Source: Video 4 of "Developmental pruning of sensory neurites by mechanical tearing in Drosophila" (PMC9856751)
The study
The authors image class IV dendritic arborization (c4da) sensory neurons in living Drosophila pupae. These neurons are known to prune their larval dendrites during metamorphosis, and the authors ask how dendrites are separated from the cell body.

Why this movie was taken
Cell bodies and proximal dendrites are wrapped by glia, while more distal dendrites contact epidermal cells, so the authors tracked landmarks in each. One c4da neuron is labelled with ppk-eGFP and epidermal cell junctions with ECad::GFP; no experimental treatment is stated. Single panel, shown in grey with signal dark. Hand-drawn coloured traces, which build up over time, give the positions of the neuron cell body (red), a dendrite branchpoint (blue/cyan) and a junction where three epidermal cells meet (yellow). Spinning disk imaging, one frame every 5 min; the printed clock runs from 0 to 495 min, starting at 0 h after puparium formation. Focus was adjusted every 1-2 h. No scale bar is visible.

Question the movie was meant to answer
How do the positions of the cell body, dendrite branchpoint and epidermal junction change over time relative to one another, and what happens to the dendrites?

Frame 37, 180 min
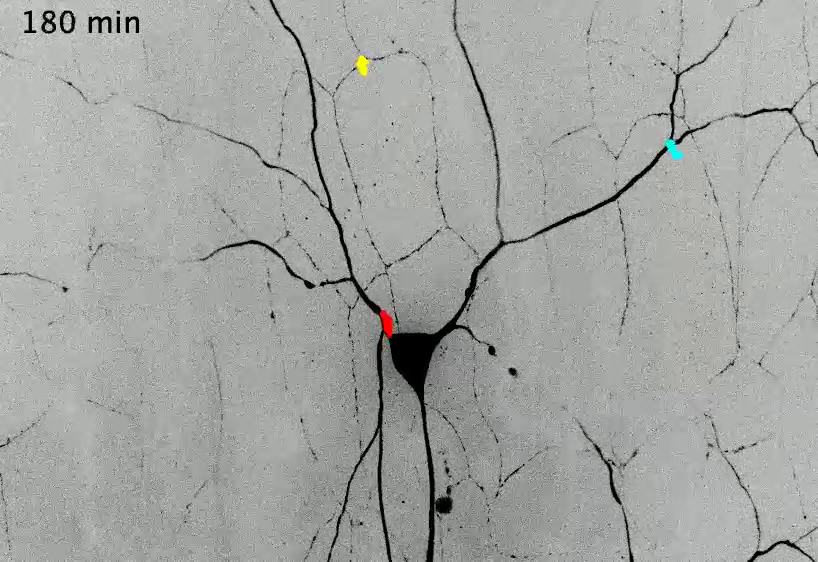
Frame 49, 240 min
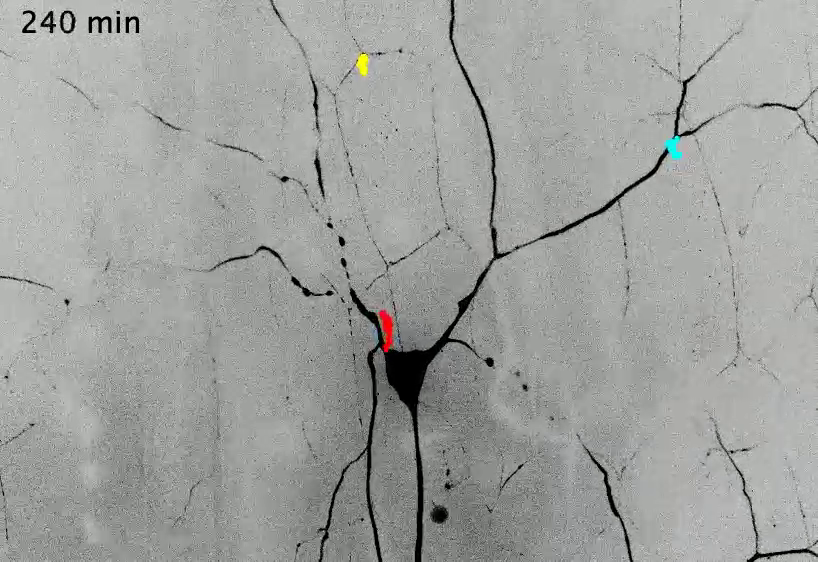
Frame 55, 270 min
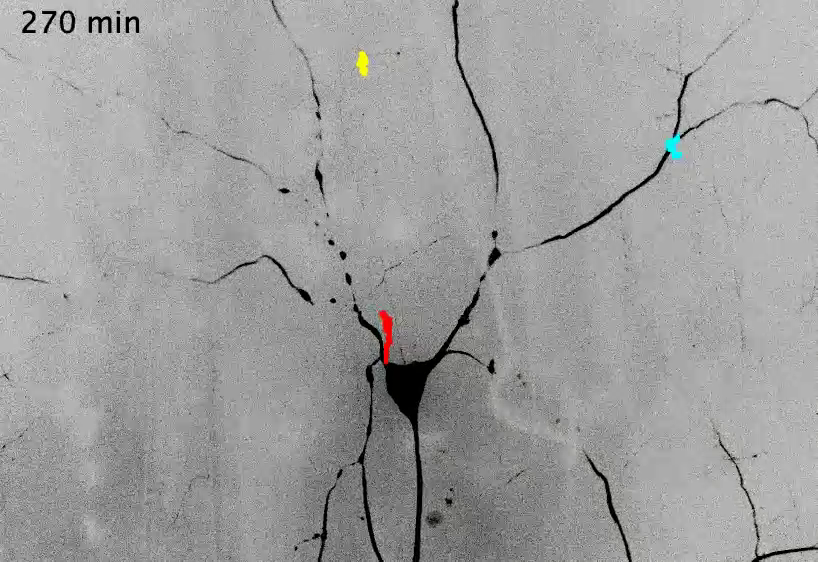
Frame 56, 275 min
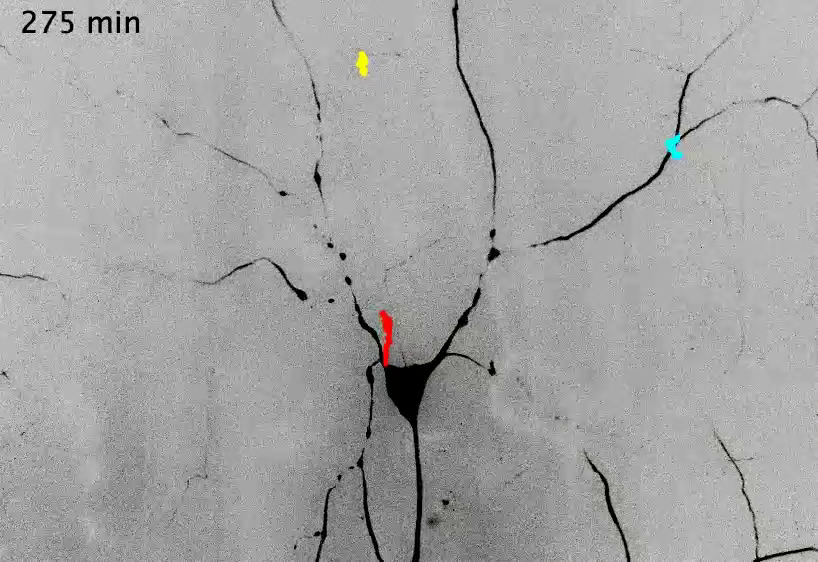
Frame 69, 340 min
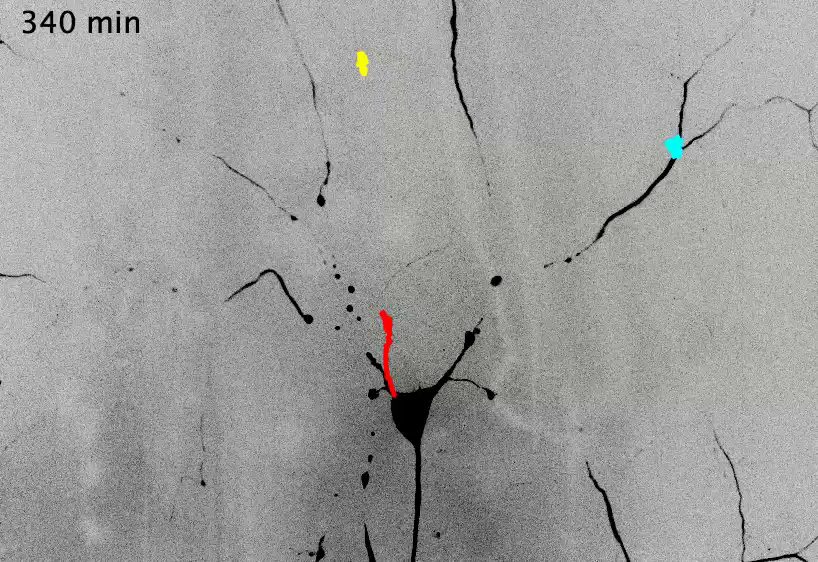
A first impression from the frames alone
A dendrite in the slackened direction is also severed close to the soma. Seen: the soma advances toward this process and its fork moves the same way but less. The process kinks at its base by 240 min, beads from about 270 min and is cut beside the soma by about 310 min. Established from other work: pruning involves local cytoskeletal loss in proximal dendrites. Inference: this proximal segment should be compressed rather than stretched, so pulling by soma displacement cannot easily explain the cut. Bending at the kink may be an alternative mechanical insult, since the break lies close to it.

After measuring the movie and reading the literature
A "slack" dendrite is cut without measured slackening
In one fly nerve cell, a branch lying ahead of the moving cell body is cut near it during metamorphosis, but the piece thought to be slack showed no measurable shortening before the cut, whereas its side branch beyond the fork did shorten before it broke.

The authors argue that dendrites of this sensory neuron are torn because the cell body moves away from distal dendrites held by the epidermis. The first reader noticed a dendrite lying ahead of the advancing cell body, which should go slack and yet is cut. The decisive test, whether it is under tension, cannot be run on this movie. What can be asked is whether the segment shortened.

The cut is real in this one dendrite: a kink by 220-240 min, beads at 275-290 min, a full gap at 300-305 min. The claim that its fork lags the cell body is not borne out: to 295 min the soma advanced 44 px and the fork 43 px, with a similar trend by template tracking. Base-to-fork path was 94-98 px in four early frames and 108-112 px shortly before the cut. I do not press this as stretch. One early reading was 104 px, and a second fork in the same neuron wandered by about 10%. The safe statement is that no net shortening was detected, apart from a 4% chord fall in the last half hour.

The kink is a poor culprit. Dye is lost first in the straight stretch beyond it, and the bend survives on the soma for at least 40 min after the cut.

The clearest shortening is beyond the fork. The side branch fell from 97 to 90 px by 270 min and 83 px by 280 min, formed an elbow, thinned there and parted at 280-285 min. A nearby spot seemed almost still, although its automatic track is valid only to 240 min. Across the neuron, 2 of 5 measured severed pieces lengthened (right primary, 19%, and the named shaft, less certain), 2 showed no lengthening and 1 shortened. In Video 3 an equivalent dendrite (1 of 1) parted at 115-160 min with its chord unchanged or shorter. Three further movies were unusable.

So the compression argument fails for the segment named, while a narrower idea survives: some pieces part without net lengthening. Cause is untested; local shear, bending at the elbow and intrinsic weakening all remain possible.

The paper already says landmarks can approach, shows one severed dendrite with almost no lengthening (Fig. 2G) and proposes sheath edges as breaking points. Proximal thinning, then varicosities, then separation is established. Figs S2 and S5 show other animals. What remains new is a measured example in one neuron, of modest interest.

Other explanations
1. Compression of the named segment (first reader). For: soma advances toward it; 4% chord fall from 265 to 295 min; the side branch beyond the fork does shorten. Against: fork keeps pace, no net shortening from 0 min. 12%.

2. Bending at the kink. For: kink precedes the cut by about 60 min. Against: the bend survives 40-85 min after the cut and the gap is 15-35 px away. 7% for the shaft. For the side branch, whose thinning is at its new elbow, bending or shear at the fork remains open, about 35%.

3. Pure stretch tearing. For: length up 4-12%. Against: beading over about 30 min; no visible recoil (bulb-fork distance 98 to 88 px). But no snap was visible in the stretched right dendrite either, and Fig. S2 recoil unfolds over minutes, so this does not discriminate well. 20%.

4. Movement-independent pruning. For: V3's dendrite parted early (1 of 1); a short right-lower process in V4 was already interrupted by 65-115 min; 3 of 5 measured V4 pieces did not lengthen. Against: most V4 cuts fall during soma movement. 30%, overlapping with the best explanation.

5. Focus loss mimicking a gap. Against: soma, axon and beads stay sharp. <5%.

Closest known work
Nearest, opened: PMC9856751 (source). Same neuron; severing, thinnings and average lengthening >10%, with at least one dendrite near 1.0. Left as new: measurements of the axon-side dendrite and its shortened side branch only.

PMC11267989 (opened in passages, 2024 review): proximal thinning, then varicosities, then separation; same sequence, no test by strain direction.

PMC13245899 (opened in passages, 2026): cites local microtubule disassembly followed by tearing; no slack case.

PMC7202059, PMC4634852, PMC7046344, PMC6126864 (search openings only, not opened): cell-autonomous pruning factors. I found no comparison of compressed and stretched dendrites in one pruning neuron; the search covers titles and abstracts of open papers only.

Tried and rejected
Automatic tracking of the fork drifted several px, so I read positions on gridded zooms. Automatic tracking of a nearby spot, meant as a stationary reference, held for f37-49 (y 523 to 519) but then jumped onto the dendrite, so its stillness after f49 is by eye only. The f31 base position is partly hidden. V3 path after 120 min is noisy (+-6 px). Measuring the upper-left fork as a further control exposed about 10% fork wander, so I withdraw the earlier statement that the segment definitely lengthened 10-15%. Recoil was not discriminating. The shaft beyond the fork has no in-frame landmark after about f25.

